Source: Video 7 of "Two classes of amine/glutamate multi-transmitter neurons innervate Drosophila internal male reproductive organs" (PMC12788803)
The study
The authors map the neurons and neurotransmitter receptors of the seminal vesicles, accessory glands and ejaculatory duct, and test which neurons male fertility needs. The accessory glands are paired, produce most of the seminal fluid, are wrapped in muscle and join the ejaculatory duct.

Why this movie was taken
It is one of a set of calcium movies of muscle in different organs of the male tract. The flies carry MHC-GCAMP8m, a calcium sensor expressed only in muscle (myosin heavy chain promoter); it is brighter when calcium rises. One greyscale panel, 720 by 720 pixels. No drug, stimulus or neuronal silencing is mentioned for this movie. The tissue looks dissected, but the preparation is not described. Frame interval, total time and scale are not given, and no clock or scale bar is printed.

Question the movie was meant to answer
Does muscle calcium change in the accessory gland, and if so, where, when and in what pattern, and does the tissue move with it?

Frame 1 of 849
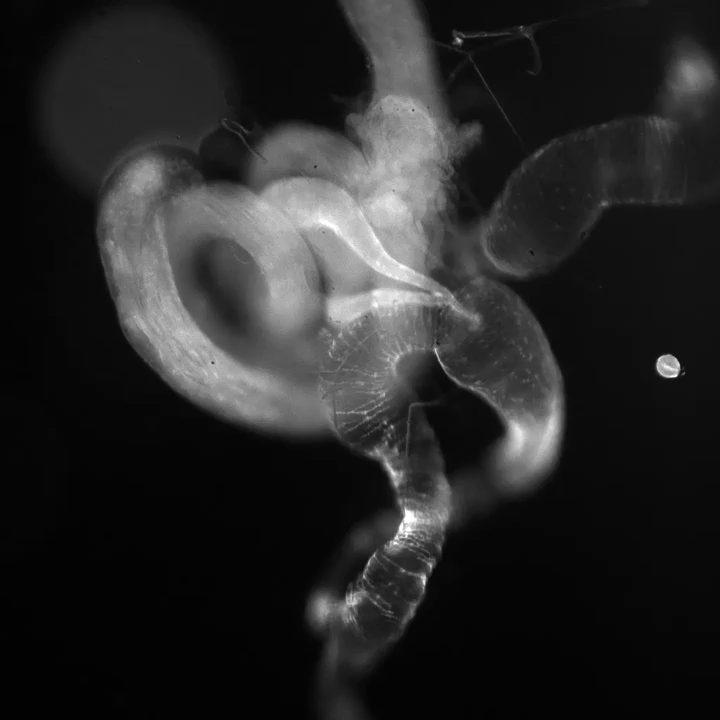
The male tract of *Drosophila* moves sperm and seminal fluid through muscle-wrapped tubes. The seminal vesicles deliver stored sperm and the paired accessory glands add secretions at the top of the ejaculatory duct. Accessory gland epithelium makes the fluid, and contraction of the muscle coat should squeeze the lumen. In muscle generally, rising cytosolic calcium triggers contraction, and GCaMP8m reports that rise. Neurons from the abdominal ganglion innervate these organs, but if the tract is isolated, any activity would probably come from the muscle itself or from cut nerve endings.

Two bright tapering tubes, probably the seminal vesicle outlets, insert together into the right lobe, beside its seam with a second lobe. Because both outlets open into it and it continues round a bend into a thinner tube, the right lobe is probably the anterior ejaculatory duct. The neighbouring lobe, ringed by circular fibres and running into the lower tube, is then probably the base of one accessory gland. The large, more uniformly bright coil is probably testis.

Muscle signal is already uneven: it is strong in hoops around the narrowed stretch of the lower tube and at the far bend of the right lobe, and weak elsewhere in both. The narrow stretch may be contracting with raised calcium, but denser muscle, more sensor or sharper focus could look the same. The coming frames test whether these bright sites change, spread and move with the wall.

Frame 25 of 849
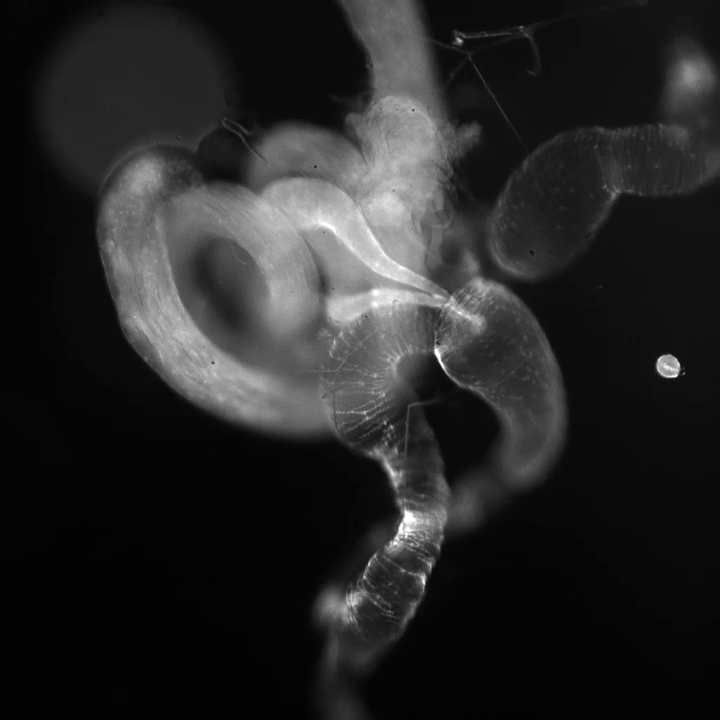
Different muscle segments are firing brief calcium transients in turn, so the coat is active in patches rather than as one sheet. The bright site at the far bend of the right lobe was a real transient: MHC-GCaMP8m signal there shifts slightly farther from the base as it fades. Meanwhile, hoops light midway along the arm of the separate blunt-ended tube, which is possibly the tip of an accessory gland. Activity spreads from there both toward the blunt end and away from it; it stops at a waist on the blunt side, and the last strong signal is at the side away from the blunt end. The arm narrows by about a third as its hoops light, as expected if calcium shortens circular fibres, while the dim blunt segment widens by about a tenth, probably filled by displaced fluid.

Muscle at the right lobe's base, where the seminal vesicle outlets attach, has now abruptly brightened, together with a blurred structure lying behind the outlets. Possibly a new wave is starting that will run toward the bend. Pacemaking muscle, residual nerve release or excitation from that neighbouring structure could trigger it. The lower tube's bright hoops barely change, which suggests sustained tone or dense muscle rather than a transient.

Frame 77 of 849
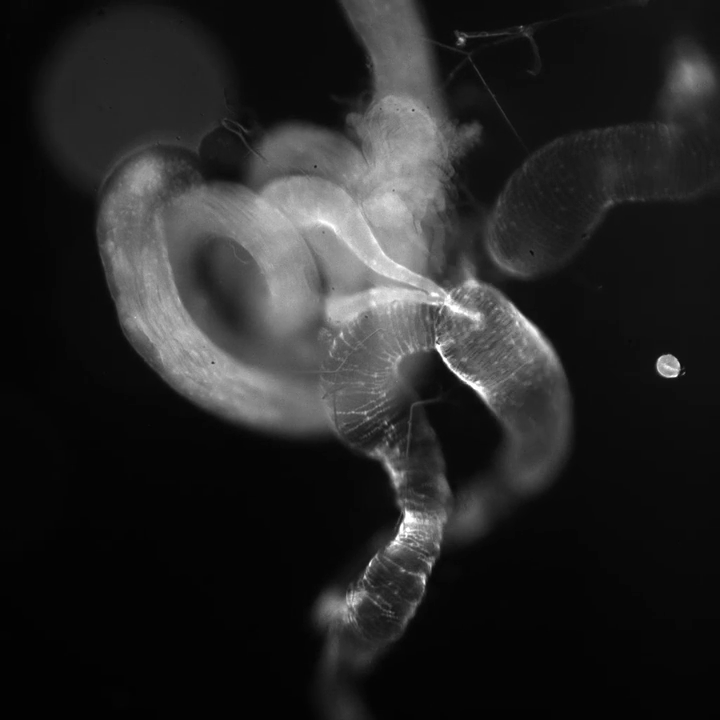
The right lobe's muscle is conducting a repeating wave of calcium that starts at the base, which confirms the run suspected earlier. MHC-GCaMP8m signal spreads from the seminal vesicle attachments over the first half of the lobe, then becomes an intense band at the far bend as the base darkens. The wall pinches at that band, consistent with calcium-driven shortening of circular fibres. After a quiet gap the base fires again, now with a sharp front halfway along and the unlit stretch beyond slightly widened, perhaps by displaced fluid. The two waves look alike about 45 frames apart, suggesting a pacemaker near the base with muscle-to-muscle spread, though rhythmic nerve release is possible.

The neighbouring lobe does not join in, so the junction seems to limit spread. The same study describes spontaneous peristaltic waves of the ejaculatory duct that start at its junction with the seminal vesicles, and this wave matches them in site and direction. If the right lobe is that duct, the squeeze runs downstream and would expel fluid. The blunt-ended tube's waist has relaxed.

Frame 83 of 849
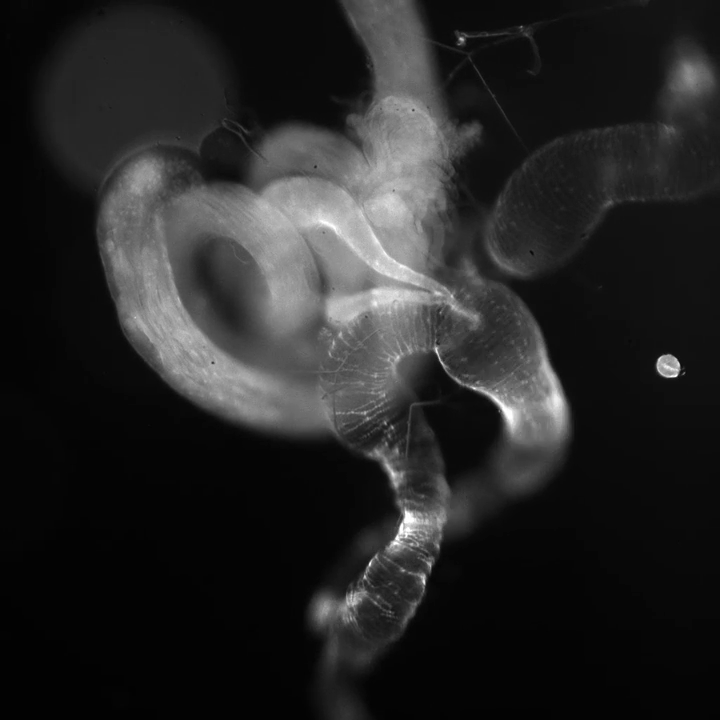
The right lobe's second calcium wave is travelling as a pulse rather than leaving the whole muscle coat active. At first the base and near half were lit. The base then goes dark while MHC-GCaMP8m signal concentrates in a band at the far bend, repeating the first wave's sequence. Muscle behind the band is therefore clearing calcium as muscle ahead raises it, probably by uptake into internal stores after a spike of calcium entry.

The wall moves with the pulse: the tube narrows at the band while the dimmed base rounds out, as expected if circular fibres shorten and then relax. This travelling squeeze is peristalsis-like and should push fluid away from the base, though the lumen contents are not visible. The out-of-focus tube beyond the bend also shifts slightly, perhaps pulled or filled by the contraction.

The vesicle outlets' attachment dims along with the base, so it may share the trigger, or simply overlie the glowing muscle. The neighbouring lobe stays quiet, further support for a barrier at the junction.

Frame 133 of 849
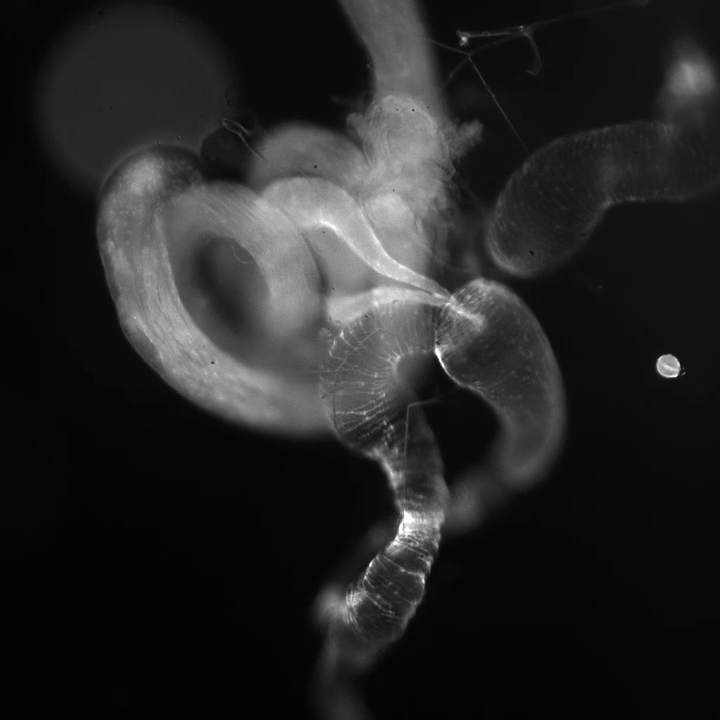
The right lobe's muscle finishes its second calcium wave, rests, and then fires a third from the same base. The MHC-GCaMP8m band moves past the far bend and fades, and the pinched wall relaxes into a smooth curve. The whole lobe then stays dim for most of the interval before fibres around the vesicle attachment light up abruptly, with a sharp edge toward the still-quiet wall. Repeated starts here strengthen the case for a trigger zone near the junction, whether pacemaking muscle or a local nerve input.

This pause is longer: the third wave starts about 62 frames after the second, so the earlier spacing of about 45 frames is not a fixed period. The rest may reflect muscle recovering its excitability or a slow build-up to threshold.

The vesicle outlets away from the attachment barely change, but their joined ends brighten at least as strongly as the lobe wall around them, so muscle of the joined ends probably fires too rather than only picking up glow. The neighbouring lobe stays quiet again, and the lower hoops stay steadily bright.

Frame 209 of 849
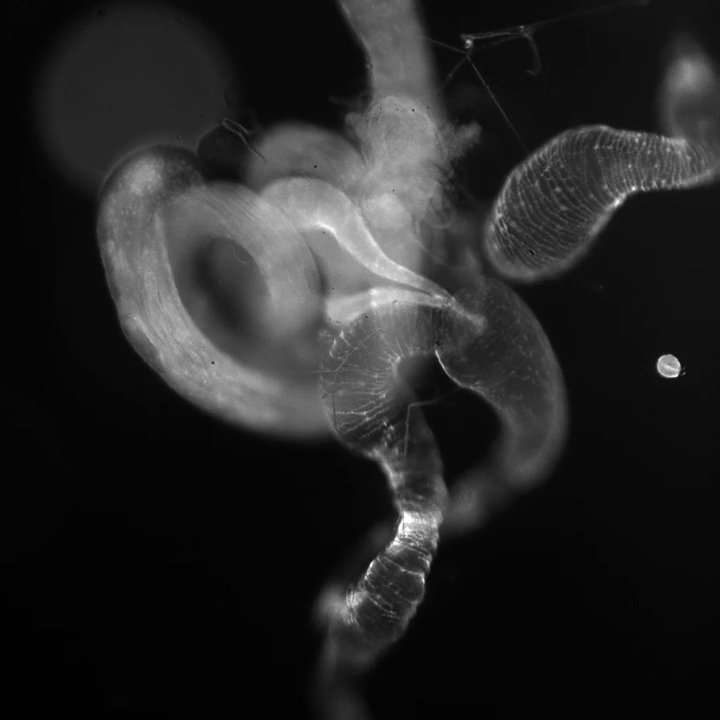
Two muscle coats now fire in the same interval, in different sequences. The right lobe's third calcium wave reaches the far bend, pinches it and clears. A fourth starts from the base less than 30 frames after the third, runs the same course and fades, leaving the lobe quiet. Such uneven spacing fits an irregular pacemaker or intermittent nerve input better than a strict clock.

While that lobe rests, the blunt-ended tube fires almost everywhere in view, as a wave toward its blunt end. MHC-GCaMP8m lights hoops in the far part of the arm about ten frames before this frame, then reaches the waist, crosses it, and now fills the closely spaced circular fibres of the blunt segment. The arm narrows by about a quarter while the blunt segment first swells slightly, so fluid is probably being pushed toward the tip. Earlier, single hoops in the arm had briefly brightened alone, suggesting fibres can fire without recruiting neighbours; the broad response probably needs stronger coupling or a stronger trigger.

The earlier dim blunt end was therefore not inactive muscle: hoops there fire now, leaving only the extreme tip dimmer. If this is accessory gland, a wave can recruit most of its visible coat within a few images.

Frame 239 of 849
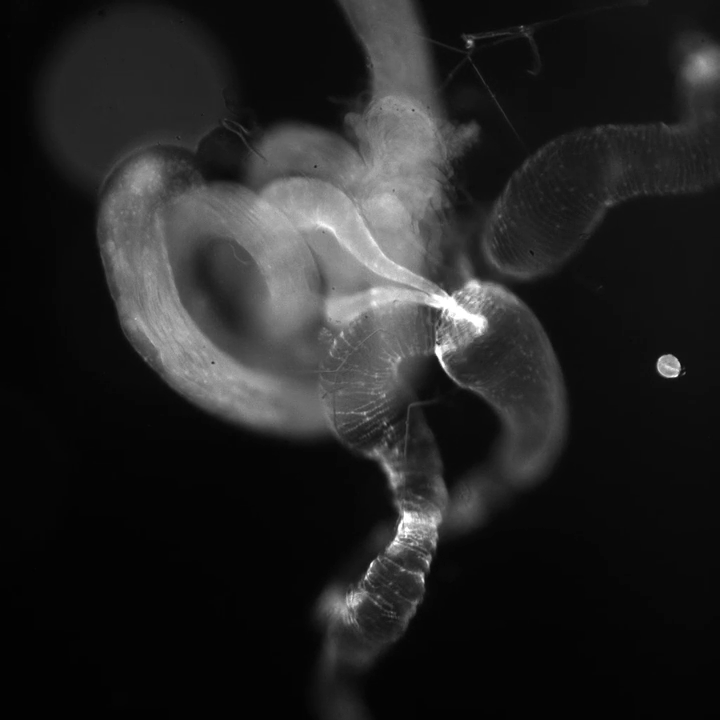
The blunt-ended tube clears its calcium in order and relaxes, then the right lobe starts a fifth wave, and the two may be linked. The tube's MHC-GCaMP8m signal falls first in the arm and last in the blunt segment, the same order in which it rose, and is mostly gone within about fifteen frames. The narrowed arm widens again as calcium falls.

Before the right lobe fires, a blurred tube behind the vesicle outlets brightens over roughly ten frames, with the signal moving to the lobe's base beside the outlets. It is probably the base of an accessory gland, perhaps of the same gland whose tip has just fired. Muscle around the vesicle attachment then goes from rest to intense signal within one image, with a sharp border against quiet wall, so excitation may have entered the lobe from this neighbour. The joined ends of the vesicle outlets glow most strongly, which suggests their own muscle fires early.

The wave comes about 76 frames after the fourth, further evidence against a fixed clock. A blurred connection cannot be followed out of view, so a trigger shared by the two coats remains possible.

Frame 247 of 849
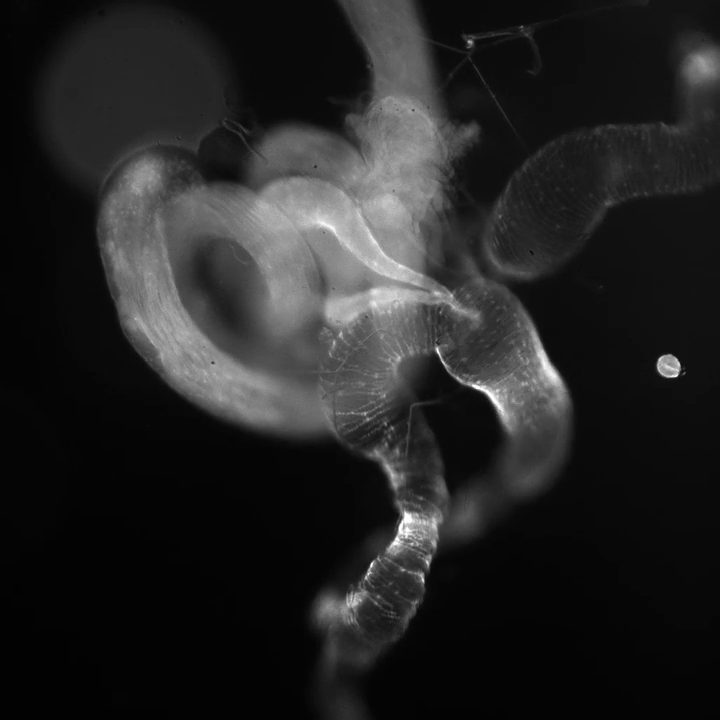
The right lobe's fifth calcium wave is now travelling as a moving ring, with muscle behind it recovering as muscle ahead fires. The MHC-GCaMP8m front stays roughly perpendicular to the tube's length, so circular fibres around the visible wall are recruited almost together. Muscle at the base lights almost at once, and the front then advances at a nearly steady pace toward the far bend; each image is held for three frames, so the movement comes in steps. A steady pace suggests that coupling between fibres is similar along this stretch.

The joined vesicle ends dim along with the lobe wall beside them. Their fading therefore does not separate vesicle muscle from lobe muscle, although their strong, early brightening still suggests that they fire close to where the wave begins.

The lobe narrows by roughly a sixth at the band, while the base behind it darkens and rounds out and the unlit bend ahead swells slightly, consistent with fluid being pushed away from the base. The neighbouring lobe again stays quiet up to the seam.

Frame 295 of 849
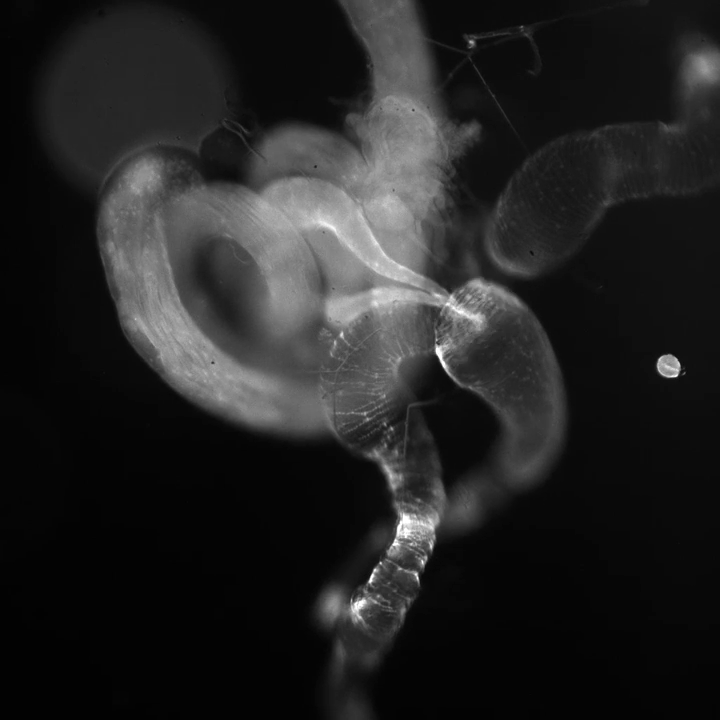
The right lobe completes its fifth wave, rests and launches a sixth from the same base. MHC-GCaMP8m forms an intense, pinched band at the far bend, then fades within eight frames as the wall relaxes into a smooth curve. Neither the base nor the blurred tube behind the vesicle outlets brightens before this start, unlike the fifth. The base can therefore start a wave alone, probably by a sudden event such as membrane depolarisation crossing threshold or a burst of nerve release.

The sixth wave is caught early: fibres at the base and the joined vesicle ends light together, with quiet, wide wall beyond. This start comes about 56 frames after the fifth.

The lower tube, steady until now, contracts at its far end. Its far hoops brighten and that stretch begins to narrow abruptly about 20 frames into the rest, losing close to a fifth of its width by the end of the interval. It does not relax again, so this looks like a switch to sustained tone rather than a brief transient, although a tilt of the tube could contribute.

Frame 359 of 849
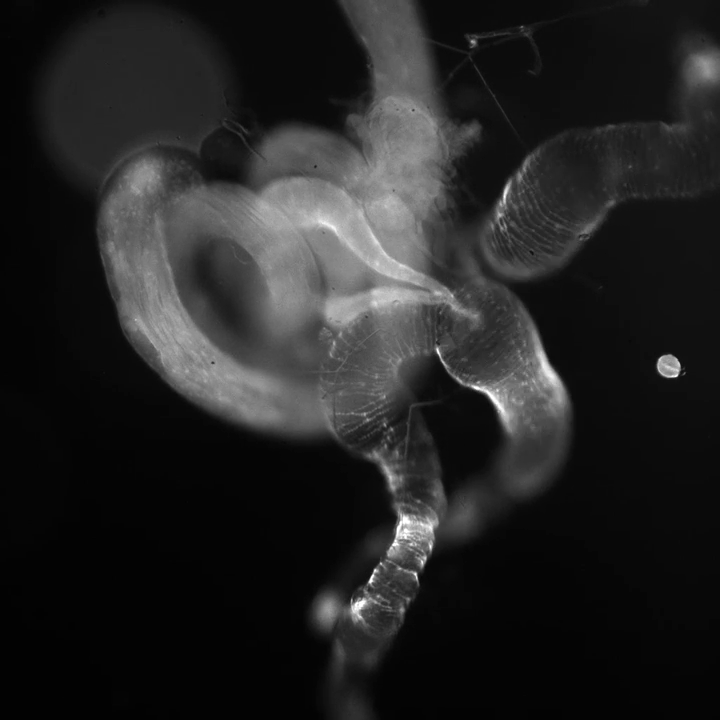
The blunt-ended tube's muscle now fires as two separate compartments, and activity in its arm precedes the right lobe's next wave. MHC-GCaMP8m brightens hoops in the arm, spreading both to the waist, where it stops at a sharp border, and away from it out of view. The arm narrows by about a third, and the wide blunt segment beyond stays dark. Some ten frames later the blurred tube behind the vesicle outlets lights up, its signal moves into the base of the right lobe, and the seventh wave starts there. The same order preceded the fifth wave, so a gland wave probably runs from the arm to a base hidden behind the outlets and then excites the lobe; a shared trigger with a delay is the alternative.

After the arm clears, closely spaced hoops in the blunt segment fire without it. The waist evidently passes excitation only sometimes, perhaps through weak coupling or fibres still refractory. The blunt segment's late firing probably reflects its own trigger rather than a delayed continuation.

The right lobe's sixth wave had crossed the bend and faded, with no such prelude. The seventh begins about 52 frames after it, and both pinch mid-lobe about 11 frames after being seen at the base, so conduction is reproducible.

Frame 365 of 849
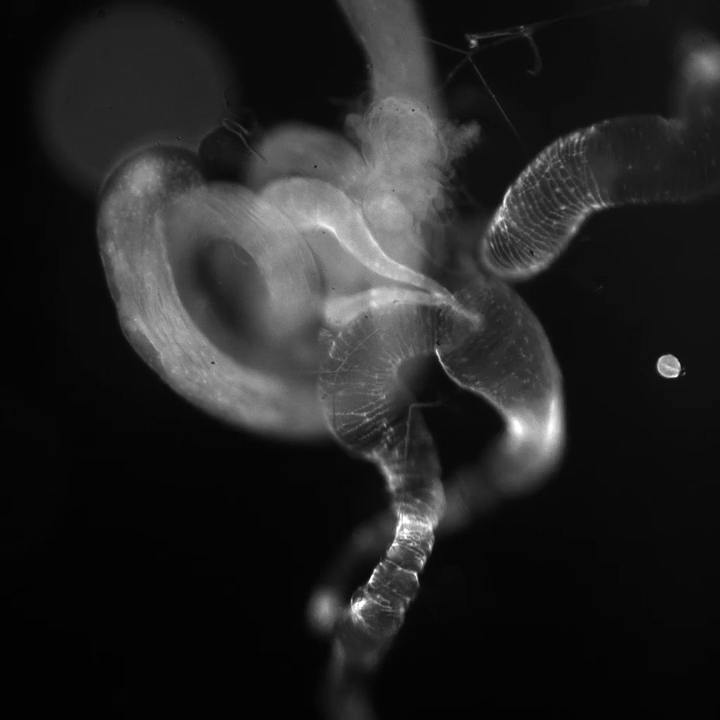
The blunt-ended tube's muscle is now conducting calcium backward, from the hoops near its blunt end toward the waist. MHC-GCaMP8m lights successive hoops until the whole blunt segment fires, with a sharp border against the still-dark arm. This supports a separate trigger near the blunt end and shows that conduction there is not one-way, since earlier activity ran toward that end. The segment narrows by about a quarter as its hoops light, while the unlit arm widens by nearly a fifth, so fluid is probably being pushed back into it.

In the right lobe, the seventh wave concentrates into a pinched band at the far bend while the base clears and rounds out, as in earlier waves.

Both tubes appear to jump and stall together only because each image is held for three frames; this shared stepping is therefore not a sign that the two coats are coupled.

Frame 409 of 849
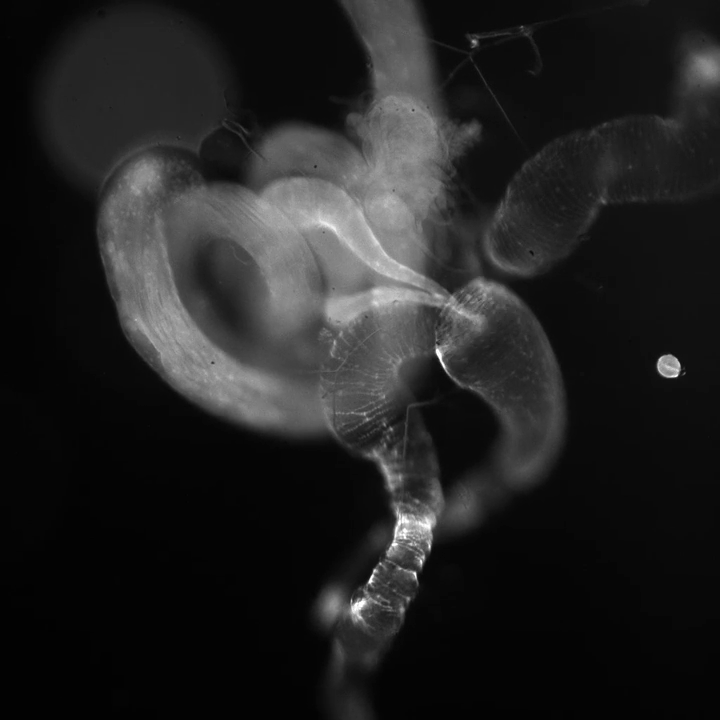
The right lobe's muscle clears its seventh wave, rests for at least 30 frames, then fires an eighth from the same base. The pinched band is gone within about seven frames and the far bend relaxes into a smooth curve. Resting MHC-GCaMP8m signal shows no ramp before fibres around the vesicle attachment light, and no signal enters from behind the outlets, again favouring a sudden local trigger. The start comes about 61 frames after the seventh, against 53 and 56 before, so the rhythm is only loosely regular.

This start appears to be caught very early: a mesh of basal fibres is lit up to the seam, while most of the lobe is still dark and wide. The joined vesicle ends are only modestly brighter, so basal lobe muscle probably leads and recruits them here.

The blunt-ended tube's hoops lose about half their signal within ten frames and fade to near rest. The segment regains only about nine tenths of its earlier width and the dark arm stays wide, so some displaced fluid probably remains in the arm. The arm never visibly fires, so the backward activity probably died at the waist, which can evidently block conduction in both directions.

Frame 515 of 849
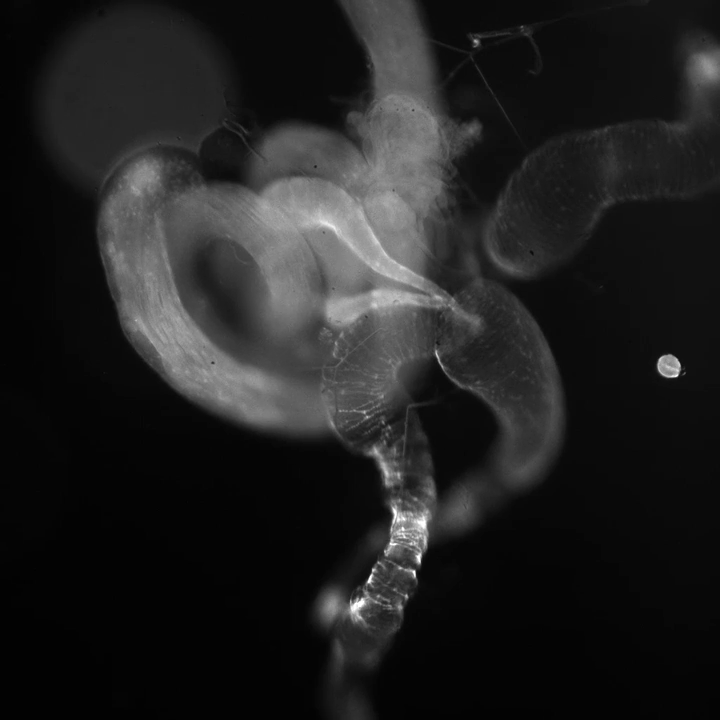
The right lobe completes its eighth calcium wave, rests, and fires a ninth that follows activity in the blunt-ended tube. Early in the interval hoops in that tube's arm fire strongly up to the waist, while MHC-GCaMP8m also runs the other way along the arm and out of view. The arm narrows by about a third and the dark blunt segment regains the width it had before its last contraction, so the arm probably pushes fluid back into it. Some 20 to 35 frames later the blurred tube behind the vesicle outlets brightens toward the right lobe, and the ninth wave starts at the joined vesicle ends and the adjacent cap of lobe muscle. This repeats the sequence before the fifth and seventh waves, strengthening the idea that a gland wave can set off the lobe.

Both lobe waves gather into a pinched band at the bend, about 54 frames apart, and the wall is dim and smooth again within 17 frames, so calcium clearance and relaxation look complete before the next trigger.

The lower tube's neck also narrows by about a seventh late in the interval and stays narrow, a second step of sustained contraction. The neighbouring lobe still joins neither wave.

